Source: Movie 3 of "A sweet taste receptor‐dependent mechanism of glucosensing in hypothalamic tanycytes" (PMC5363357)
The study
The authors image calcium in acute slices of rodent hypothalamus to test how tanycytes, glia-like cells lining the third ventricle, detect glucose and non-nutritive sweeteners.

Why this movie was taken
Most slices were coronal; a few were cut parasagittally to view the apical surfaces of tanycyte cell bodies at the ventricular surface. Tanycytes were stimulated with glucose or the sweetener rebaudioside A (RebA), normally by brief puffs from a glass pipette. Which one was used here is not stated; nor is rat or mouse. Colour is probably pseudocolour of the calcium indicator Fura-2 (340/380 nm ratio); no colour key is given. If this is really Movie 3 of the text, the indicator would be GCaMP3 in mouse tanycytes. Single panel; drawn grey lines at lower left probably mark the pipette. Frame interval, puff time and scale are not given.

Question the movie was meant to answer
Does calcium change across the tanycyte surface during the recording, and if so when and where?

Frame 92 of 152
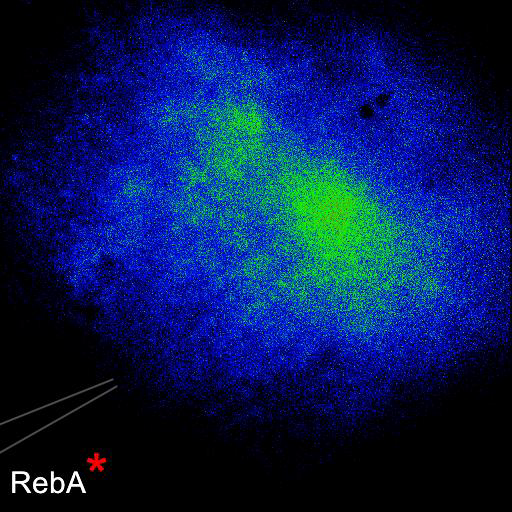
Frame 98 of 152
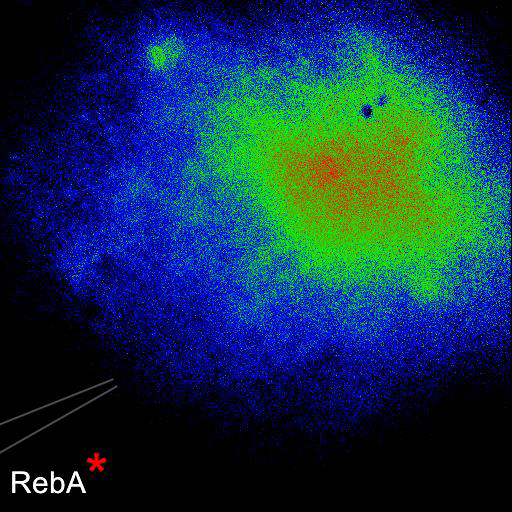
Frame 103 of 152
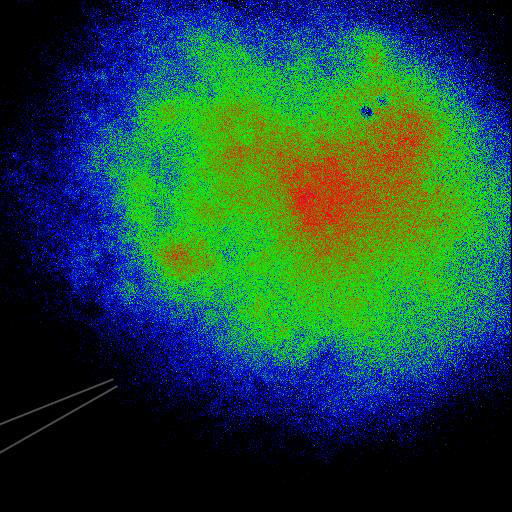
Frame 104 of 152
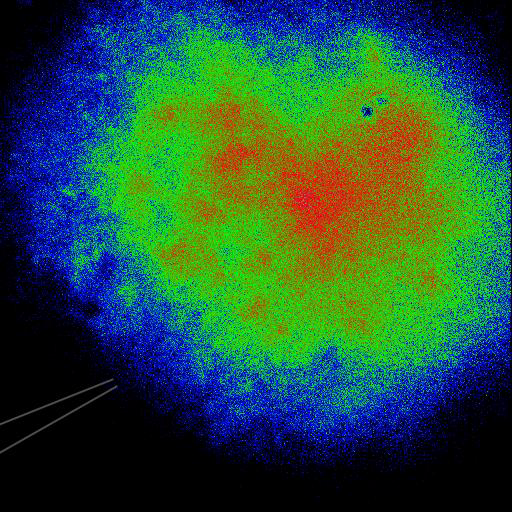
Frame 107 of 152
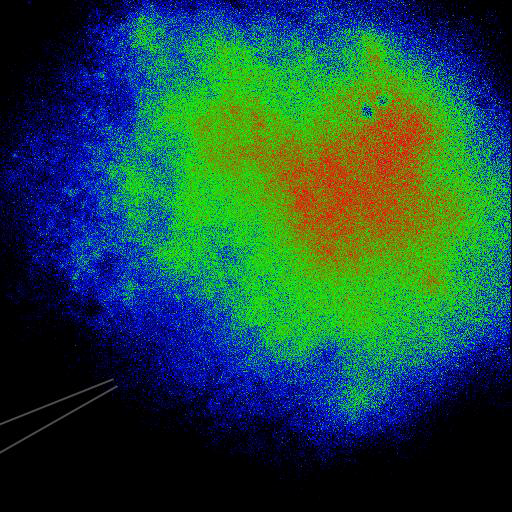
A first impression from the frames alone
The collective response after the RebA mark starts far from the pipette and travels toward it. Frames show the far side rising at 91-92, a broad far-side field by 95, an inner border moving toward the pipette over 98-104, and cells beside the tip rising only at 105, for about one frame. A puff diffusing from the tip should recruit in roughly the opposite order. Known: tanycytes release ATP and propagate calcium waves. Inference: the far side may hold lower-threshold or more sensitive cells, or the jet or bath flow may carry the stimulus there. The drawn pipette does not move when the tissue pattern shifts at frame 77, so its true tip position in the second recording is uncertain.

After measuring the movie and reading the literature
Sweetener calcium wave begins far from the pipette
In the single sweetener trial filmed on one slice of hypothalamus, calcium rose first on the side of the tanycyte sheet away from the drawn pipette and reached the tissue near the pipette last, but the film cannot show why.

The decisive tests, a tracer in the puff, a moved pipette and an ATP-receptor blocker on this sheet, cannot be run on the files. The only repeat at hand, glucose on the same slice, did not show the same order: 21 of 144 outlined cells responded, with no relation to distance. What follows concerns one sweetener trial.

Tanycytes line the third ventricle and answer puffed sugars and sweeteners with calcium rises that can pass from cell to cell. In the RebA trial the rise does begin away from the drawn pipette. After small dorsal groups flash at frames 88-90, the far side brightens from frame 91 and about half of the tissue is active by frame 100. The rest fires at frames 103-104, just after the stimulus mark ends. Before frame 102, none of the 45 outlined cells nearest the tip had risen, against 22 of the 47 farthest. The pattern is not perfect: 24 of those 47 far cells also waited until frame 103 or later, and the relation at half-maximum is weak (rho -0.33). Tip tissue stayed raised for several frames, not one. Uneven brightness, flashes, drift and repeated frames do not explain the order.

The cause is open. An ordinary tanycyte wave, carried by ATP as the paper shows in other slices, starting on the far side and spreading outward, fits best. I cannot match its two stages neatly to the paper's primary and secondary responses. The first stage here is large, spreads and persists, while the paper's primary response is small and local.

Why it started there is less certain still. The jet or bath flow may have favoured that side, but the extended pipette axis meets only one of four early centroids closely. A more responsive patch is possible. The tip may have been elsewhere, because the tissue moved about 48 pixels between recordings while the drawing stayed. However, only a tip near the right-centre of the field would turn the order into outward spread. The far field may also be out of focus, and spontaneous activity was present.

The source paper says only that such waves "spread radially in all directions". The figures opened do not show this slice. What is left as new is small: in this trial the spread was not radial from the drawn pipette.

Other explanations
1. Jet landing or bath flow chose the far side (about 35%). For: pressurised puffs in a flow chamber; the sister paper draws bath flow; the refitted axis passes 5 px from the f92 centroid. Against: it misses the f91, f95 and f100 centroids by 47, 79 and 90 px and the glucose far patch by 62 px. My earlier axis evidence is therefore weak. No tracer.

2. A more responsive patch (about 25%). For: the largest mid-field glucose response was at (370,190), near the RebA start (362,211). Against: with the 48-px tissue shift these are only roughly the same cells; a tip-side spot fired one frame earlier with glucose (f45 and f46).

3. The tip was elsewhere in the second recording (about 20%). For: tissue moved, drawing did not; focus was reset for each recording. Against: a tip moved with the tissue still gives -0.77, and the order stays inverted for tips tried as far in as (256,256); it turns outward only at (300,230) or beyond. That needs a move of about 240 px.

4. Spontaneous wave coinciding with the puff (about 15%). For: spontaneous patches before the mark (f4, f86), and the first rises after it are small groups. Against: none of those spread across the sheet; pre-mark windows give 1 of 144 and 2 of 137.

5. Display, splice, drift or flash (about 5%). Against: normalised timing, dark corners, steady registration.

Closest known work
Nearest, opened: PMC5363357, the source. Same: sweetener-evoked tanycyte waves, ATP/P2Y1 dependence, "radial" spread. Left as new: only the origin relative to the drawn pipette, in one trial.

PMC5681271 (opened): same puffing method, about 16 puffs at about 1 s, tip 60 µm from cells, bath flow drawn; ATP wave into parenchyma at 3.6 µm/s. Differs: edge-on; no far-side start in the passages read.

PMC4511346 (opened, review): ATP-mediated waves; subpopulations may sense glucose differently. Differs: no map.

PMC5640625 (abstract only): astrocyte waves by gap junctions near and ATP far. Differs: mechanical start.

PMC10033832 (abstract only): tanycyte subpopulation with bitter-taste genes. Differs: no sweetener wave.

Frayling et al. 2011, the first report of these waves, could not be opened (an id recalled from memory failed), so a far-side start there is not excluded.

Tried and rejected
Outward spread from the drawn tip: rho negative in every version, weakest -0.33. Brightness bias, flash and repeats after f41, drift over f99-107: rejected. Far-to-near order with glucose: not found. Clean match of stage one to the paper's primary response: withdrawn (amplitude, spread and persistence). Pipette-axis argument: weakened after refitting. In the first version the star frames were cited to a check, whose count mixed label and star; a check isolates the star. The first circle detection found only 5 and was discarded. The f7-21 sham window is contaminated. Glucose and RebA patch identity: inconclusive. Literature: no wave starting away from the puffer found in the results returned.

